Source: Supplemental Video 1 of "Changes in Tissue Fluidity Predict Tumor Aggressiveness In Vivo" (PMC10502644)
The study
The authors compare published in vivo magnetic resonance elastography of tumours with tabletop elastography of collagen gels and live 3D microscopy of freshly removed human tumour tissue.

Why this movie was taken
It is live imaging of an untreated piece of a primary human breast tumour (stage 2 invasive ductal carcinoma, 48-year-old woman), cut by hand with a scalpel and kept in culture medium. Red is a vital DNA stain (SPY650-DNA, nuclei); green is a vital F-actin stain (SPY555-Actin). It is a single panel from a spinning disc confocal; the related still is a maximum projection of 20 slices over 180 µm. The paper describes a dense cell cluster beside a stroma-like area with few cells and fibre-like actin, and vessel-like structures in the background; nothing is labelled in the frames. The methods give one stack every 10 min for 12 h, but the text calls this a 7 h observation, so the exact length is unsure. No clock is printed. Scale bar 50 µm.

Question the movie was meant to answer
Do cells in the different regions of the living explant change position over hours, and if so how?

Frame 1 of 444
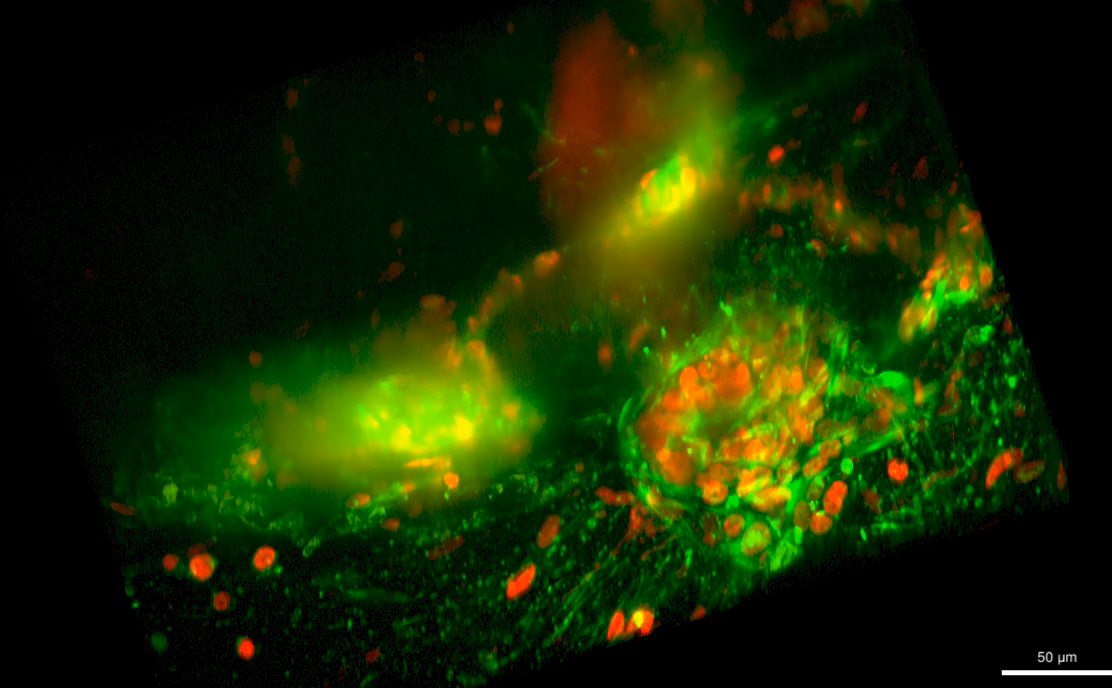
This explant keeps part of a breast carcinoma's architecture alive outside the body: epithelial cancer cells packed into nests, set in a matrix-rich stroma that normally houses fibroblasts, immune cells and vessels. Cancer cells in a nest are held by cell-cell adhesions and cortical actomyosin. To change places they must squeeze past neighbours and deform their nuclei, so crowding can jam them like a solid, while softer or more elongated cells can stay fluid. Stromal cells instead move singly through collagen, which is unstained here.

At the start, SPY650-DNA shows a compact cluster of closely apposed, often oval nuclei around a nucleus-poor centre, possibly a lumen or simply cytoplasm. SPY555-actin marks curved bundles along the cluster's edge, probably elongated stromal cells or peripheral tumour cells wrapping it. Beside it, nuclei are sparse, some round and some elongated, among roughly aligned actin fibres and many small actin-rich spots, perhaps protrusions or cell fragments from cutting. Curving rows of nuclei farther back could be vessel walls, though without blood flow. The hazy masses are too blurred to resolve cells.

One frame cannot show motility or viability. The test is whether nuclei exchange neighbours, migrate individually, or merely drift with the tissue.

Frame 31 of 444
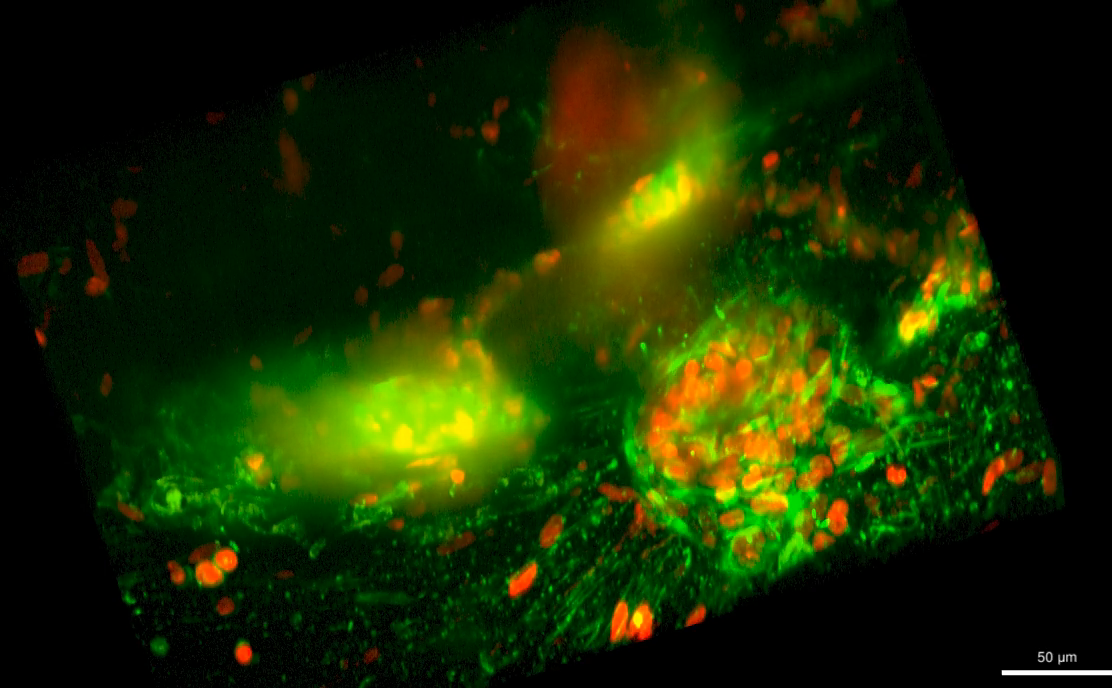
A cell in the sparse stroma-like region is migrating on its own, giving the first direct sign that this explant is alive and motile. Its round nucleus starts more than two nuclear diameters from a similar one, creeps closer, speeds up, makes contact and then slides round its neighbour's side. It covers roughly 18 µm toward that neighbour while a fainter compact nucleus nearby moves about 10 µm the other way, so tissue drift cannot explain it. SPY555-actin spots stay beside the moving nucleus, consistent with a thin cortex or small protrusions. The rounded shape suggests an amoeboid immune or tumour cell, but without a lineage marker this is a guess, and whether the contact is adhesion or a chance meeting is open.

The dense cluster keeps its outline, but its lower margin is leaky: a small bright nucleus emerges there and moves about 15 µm outward in two steps before it is lost. Neighbour exchange inside the cluster is unproven. Nuclei newly visible at the far edge appear in place, probably from staining or imaging depth rather than invasion.

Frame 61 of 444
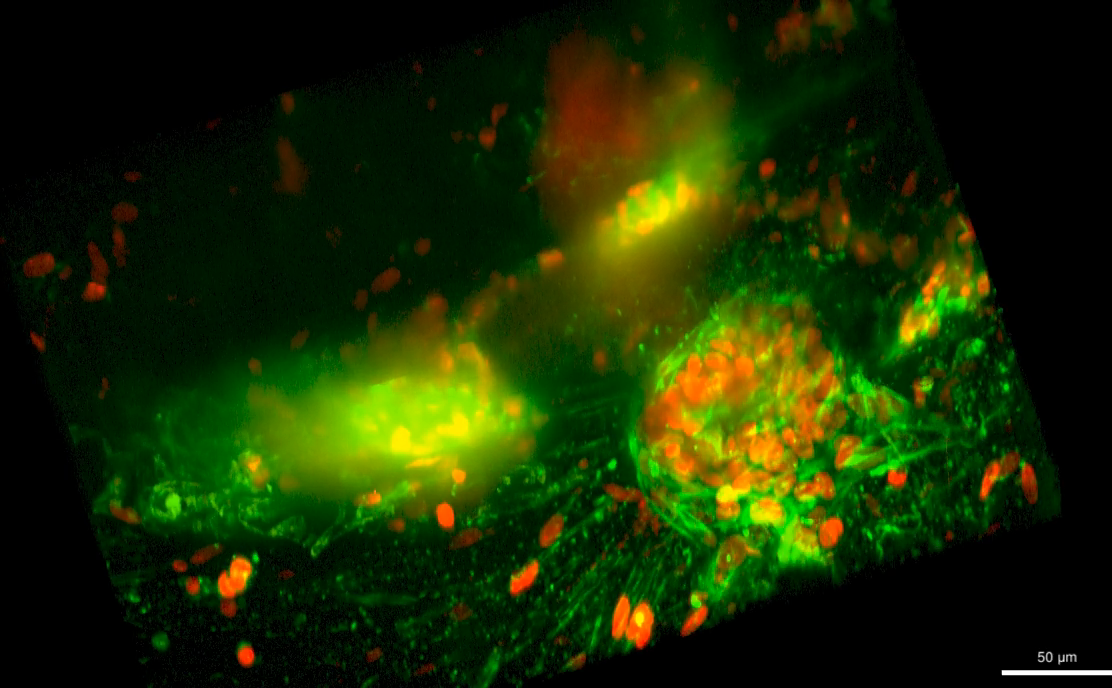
A second, much faster cell crosses the stroma, showing that motility there ranges widely. Its elongated nucleus appears below the hazy mass, not traceable to any earlier nucleus, so it probably entered from another depth. Caught in three successive stacks, it travels about 50 µm toward the dense cluster's side, becoming more compact. The movie holds 73 distinct stacks, which fits the stated 10 min for 12 h, so this is about 2.6 µm/min net: close to the 3-4 µm/min of CD8 T cells in human tumour stroma [PMC4600956] and faster than most mesenchymal tumour cells or fibroblasts. An immune cell is therefore my guess; a loose cell carried along the cut surface is less likely but not excluded. The contacting stromal pair keeps shifting and overlapping and moves about 10 µm together. Elongated nuclei between the actin fibres barely move, arguing against tissue flow.

The dense cluster keeps its outline and its core largely holds, but its stroma-facing margin is more dynamic: one large nucleus stretches and shifts several micrometres among actin-rich cells. That suggests more freedom at the edge, without proving neighbour exchange inside.

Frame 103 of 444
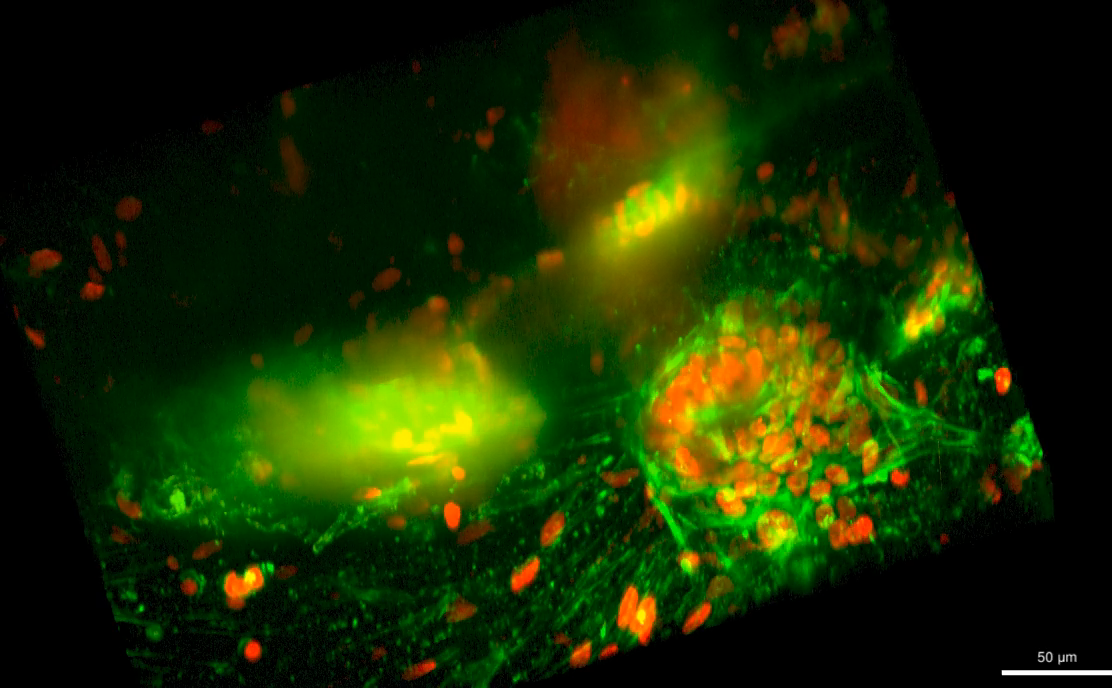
The dense cluster is now behaving differently in its two parts: its deeper side stays packed around the nucleus-poor centre, while its stroma-facing side loosens. Nuclei there become separately visible and spread outward by several micrometres, and one wedge-shaped nucleus turns upright. At the lower margin a large, dim nucleus leaves the nest, sliding about 18 µm into the adjoining matrix in an hour and then fading. That pace suits a loosely held tumour cell or fibroblast, and depth change may end the sighting.

Along the margin, SPY555-actin bundles lengthen and converge on a point in the stroma; spreading, contractile cells probably build them, though bundles coming into focus is the alternative.

Single cells keep running. The fast stromal cell advances about 25 µm more and is lost, then a similar nucleus appears about 50 µm back and repeats the path, so it or a follower uses the same track. Beyond the cables, a compact nucleus jumps about 30 µm outward with an actin-rich patch behind it, as in a leukocyte. Two elongated nuclei near the tissue edge converge by about 15 µm, then dim as a speckled actin-rich mass enters.

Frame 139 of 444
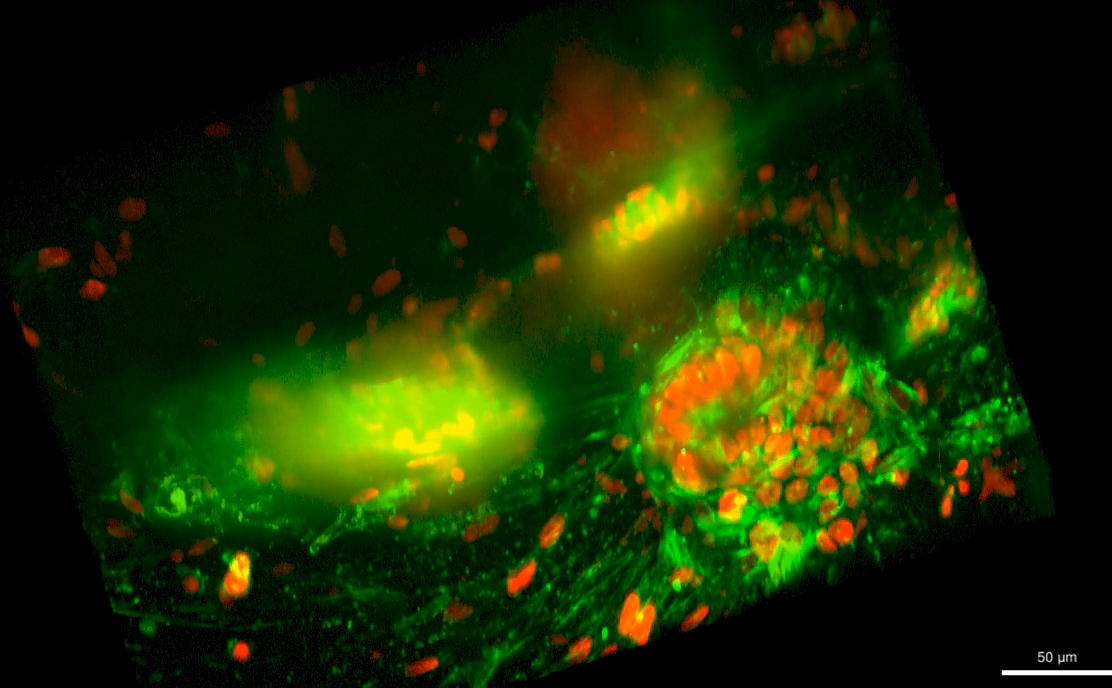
The cells along the cluster's stroma-facing edge are dismantling the long actin cables and building shorter, broader structures. The bundles that converged in the stroma thin and lose their outer tips, leaving a frayed fan beside the cluster, and the straight bundle on its lower flank breaks up too. A stromal nucleus beside the fan stays sharp and in place, so lost focus is a weaker explanation. Probably adhesions let go and actomyosin retracts or disassembles, making these cables transient protrusions rather than stable anchors. Meanwhile, an actin-rich fan spreads outward beside a large marginal nucleus.

Beyond the cables, the speckled actin-rich mass at the tissue edge broadens to about 40 µm. Next to it, where two elongated nuclei had faded, several compact nuclei and an irregular, branched one appear; arriving leukocytes, fragments of dying cells or crossing nuclei would all fit. The contacting pair in the stroma pivots from side by side to upright without separating, consistent with adhesion.

The cluster's deeper side holds its arc, and several elongated nuclei now clearly point toward the nucleus-poor centre, favouring retained gland-like polarity.

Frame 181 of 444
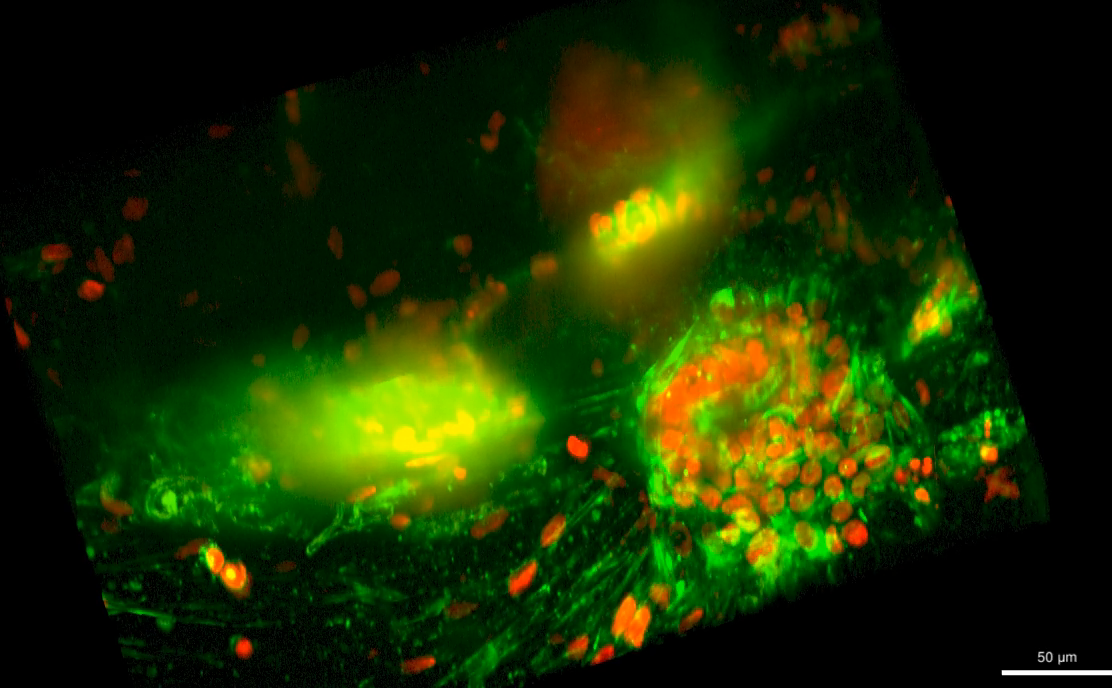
Another fast stromal cell is searching rather than heading one way. Its compact nucleus brightens in the stroma by the cluster's deeper side, perhaps arriving from another depth, runs about 25 µm along that side in one 10-min step, then turns back about 20 µm. At about 2.5 µm/min this again favours an amoeboid leukocyte; T cells in human tumour stroma also move back and forth between collagen fibres [PMC4600956]. The reversal argues against tissue flow.

Beyond the stroma-facing margin, the compact nuclei shift roughly 15-20 µm toward the cluster as small, closely spaced lobes. They could be a segmented neutrophil nucleus, several small immune cells or apoptotic fragments; the irregular nucleus behind them stays put. The contacting stromal pair tilts and its nuclei separate more clearly, so their contact looks loose.

The nest itself rearranges locally. Two large marginal nuclei that touched draw apart, their centres going from about 12 to 20 µm, as actin fills the gap. The deeper arc's lower end breaks from a bright streak into separate rounded nuclei, while its upper part holds. The rest settle into a mosaic. Marginal actin keeps remodelling, and a rounded cap brightens on the far margin, possibly a protrusion.

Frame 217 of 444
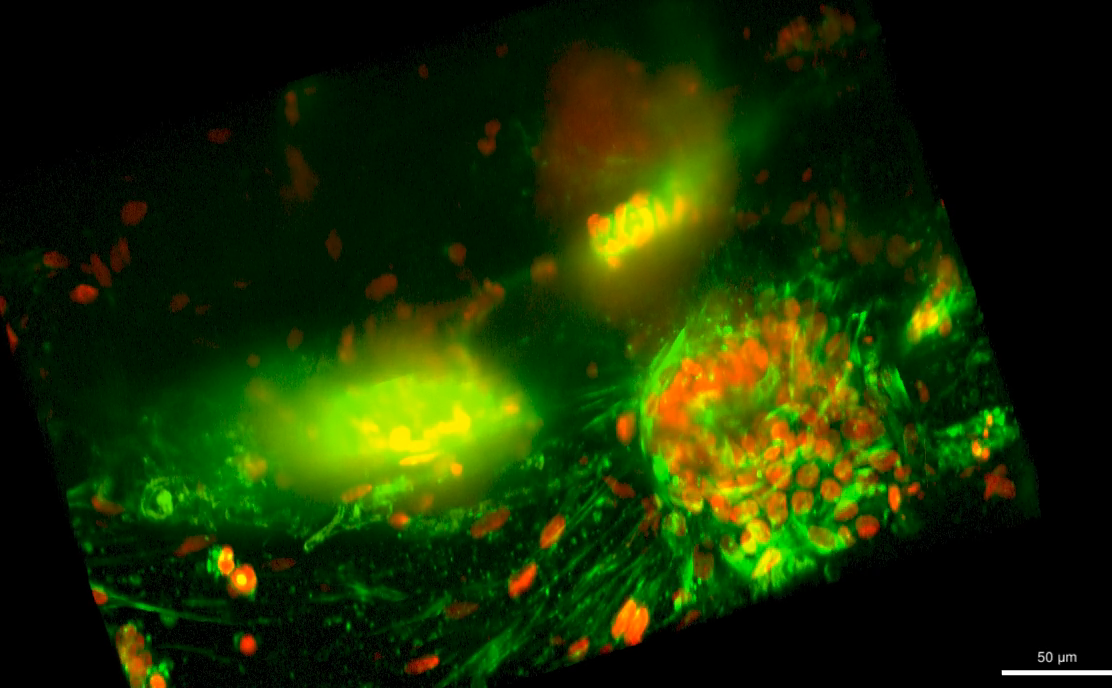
The searching stromal cell appears to turn toward the cluster and slow beside it. Its compact nucleus drops nearly out of view, then a similar one appears about 12 µm from the last position and covers roughly 30 µm in slowing steps. It ends up elongated along the actin-rich rim, a few micrometres away. If this is one cell, it probably moved in depth between sightings; slowing and turning suit a leukocyte meeting denser matrix or peripheral cells, but the rim could also be simply an obstacle. It does not enter the nest.

On the opposite side, the compact nuclei creep another 10-13 µm and reach the stroma-facing margin. At the lower margin, the two large nuclei part further, to about 26 µm, so local neighbour contact there is being lost. On the lower flank, a dim nucleus moves about 12 µm outward and becomes elongated as the actin column beside it thins and breaks up. A nearby stromal nucleus pair barely moves, so this looks like local migration. The far-margin actin cap sharpens and disappears, favouring a transient protrusion. Nuclei emerging at the tissue's cut edge may reflect a shifted field.

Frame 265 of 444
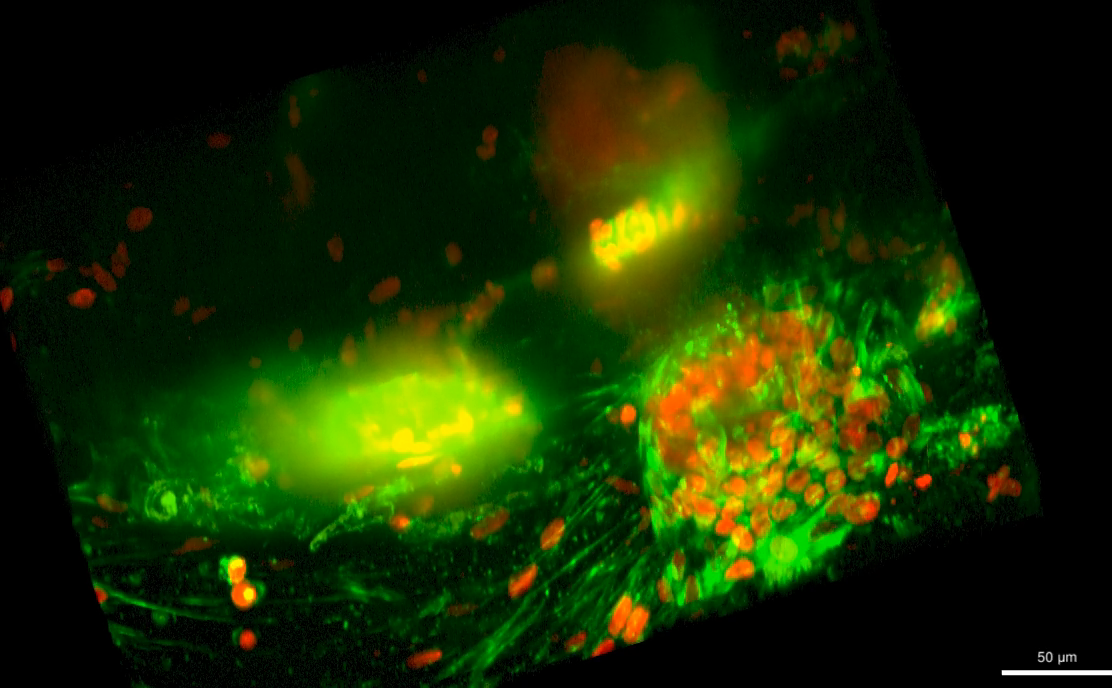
A cell on the nest's lower margin spreads and then crawls, giving the clearest sign yet of cells changing neighbours, though only at the edge. Its large, dim nucleus first holds position while SPY555-actin brightens around it, then rounds and moves along the margin, about 18 µm in under an hour. Pointed actin-rich arms remain on its trailing side; it nears the large nucleus it had parted from and roughly doubles its distance from the neighbours behind. Probably actin-driven protrusion and new adhesions at the open edge pull it forward while cell-cell contacts loosen; tumour cell or fibroblast remains undecided, and overlap in depth could exaggerate the changes. On the flank, the elongated nucleus continues about 14 µm outward toward the cut edge.

Beside the deeper rim, a compact nucleus alternates by about 15-20 µm along the rim between successive stacks, round then elongated, without entering. That fits a leukocyte patrolling along a barrier, but two such nuclei are visible together midway, so two cells may be taking turns in view.

The nest's deeper outline holds. In the stroma, the contacting pair stays stacked without separating, while elongated nuclei among the fibres barely move.

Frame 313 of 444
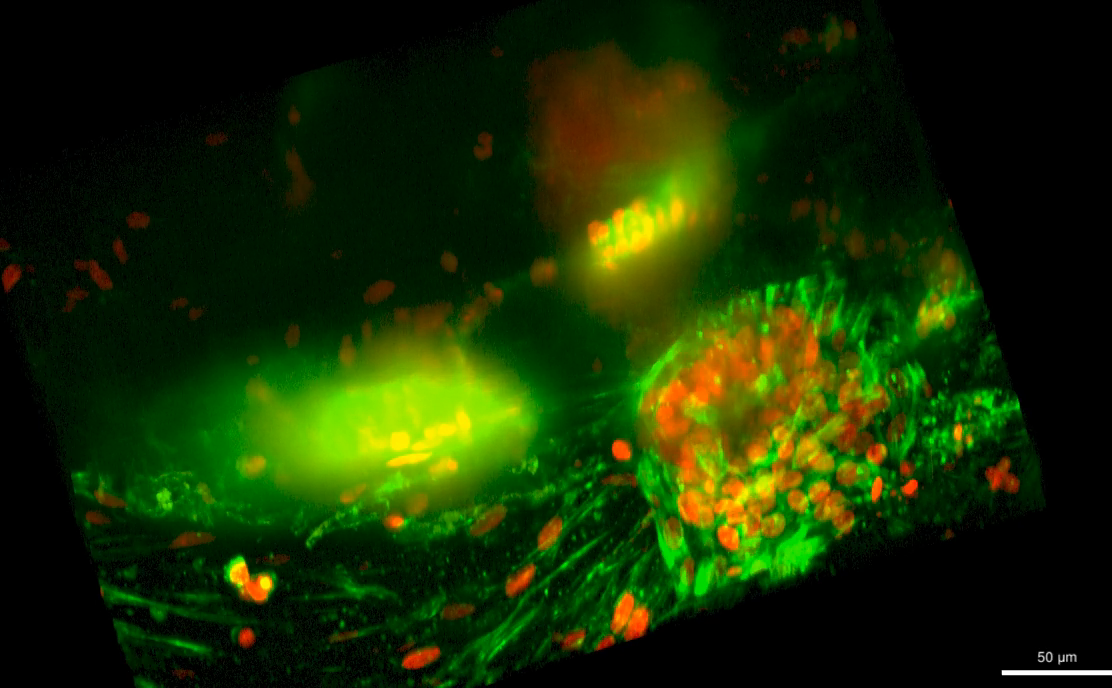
The crawling cell on the nest's lower margin slows and leaves part of its actin behind. Its large nucleus moves about 10 µm further the same way over an hour, then fades, while SPY555-actin remains behind it as a broad, frayed sheet whose pointed arms shorten. Probably the cell body slid out from under its own trailing lamella or beneath other cells; the sheet could also belong to a neighbour. A compact nucleus beside it flattens along the cut edge, swells again and then fades. On the adjoining flank, spindle-shaped cells brighten in actin and an elongated nucleus inside one slides about 9 µm toward the lower margin, consistent with cells crawling around the nest.

At the stroma-facing margin, actin gathers into a bright hook, then splits into short parallel strands, another protrusion cycle. An actin-outlined cell becomes distinct beside the nucleus-poor centre and blurs again, suggesting cortical or depth change. Loosened nuclei shift several micrometres, while the deeper arc keeps its outline.

The probable leukocyte dims, brightens again and shuttles roughly 10-15 µm beside the rim without entering. The contacting stromal pair swings within 20 min from upright toward side by side, still touching.

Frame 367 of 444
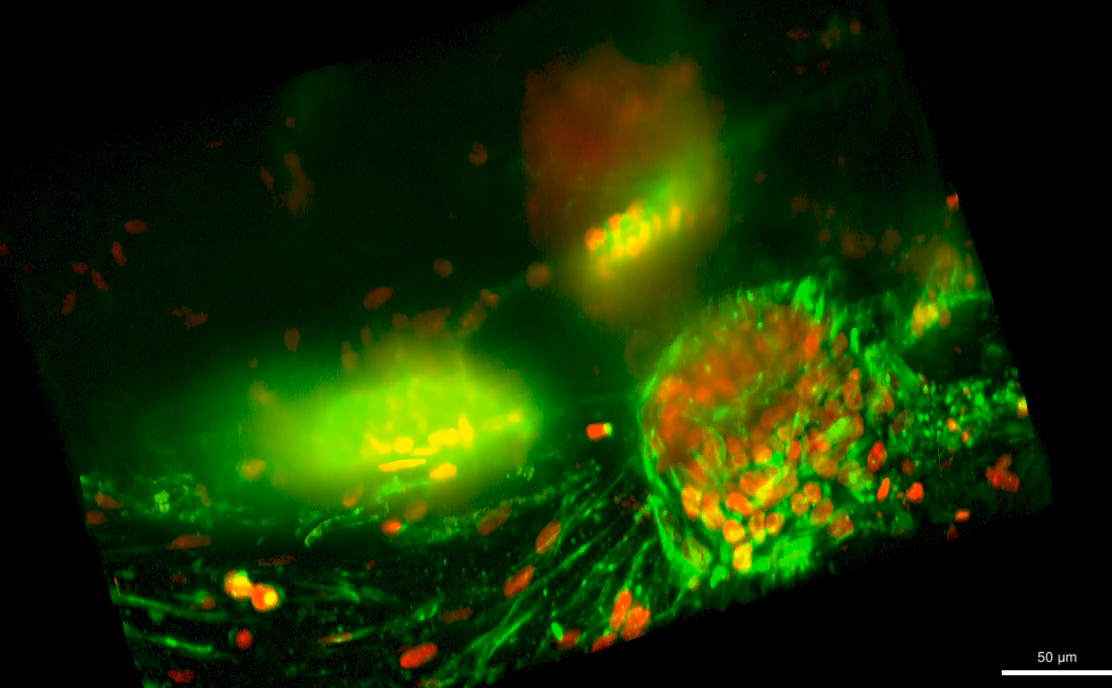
The probable leukocyte stays motile but turns away from the nest. From beside the rim it moves outward about 10 µm, dims as if changing depth, then brightens farther out and swings back roughly 10-15 µm. An SPY555-actin patch sits on its nest-facing side at the end. Having just moved that way, it could carry a leading protrusion, but a uropod (contracted rear) preparing for reversal or a separate actin-rich structure is also possible.

Spindle-shaped cells keep moving around the nest. On the lower flank two elongated nuclei slide about 10 µm in file, one rounding the corner onto the lower margin, while actin strands lengthen beside them, so the rim is being covered by crawling cells and not only by brighter staining. At the lower margin, a nucleus emerges late exactly where the compact one had faded, probably the same cell resurfacing, and the actin sheet is flanked by smaller patches.

The deeper arc keeps its outline, but its nuclei blur while loosened nuclei sharpen and show clearer actin borders; a depth shift is likely, so stability there is now harder to judge. The stromal pair settles side by side, with a third nucleus showing behind it.

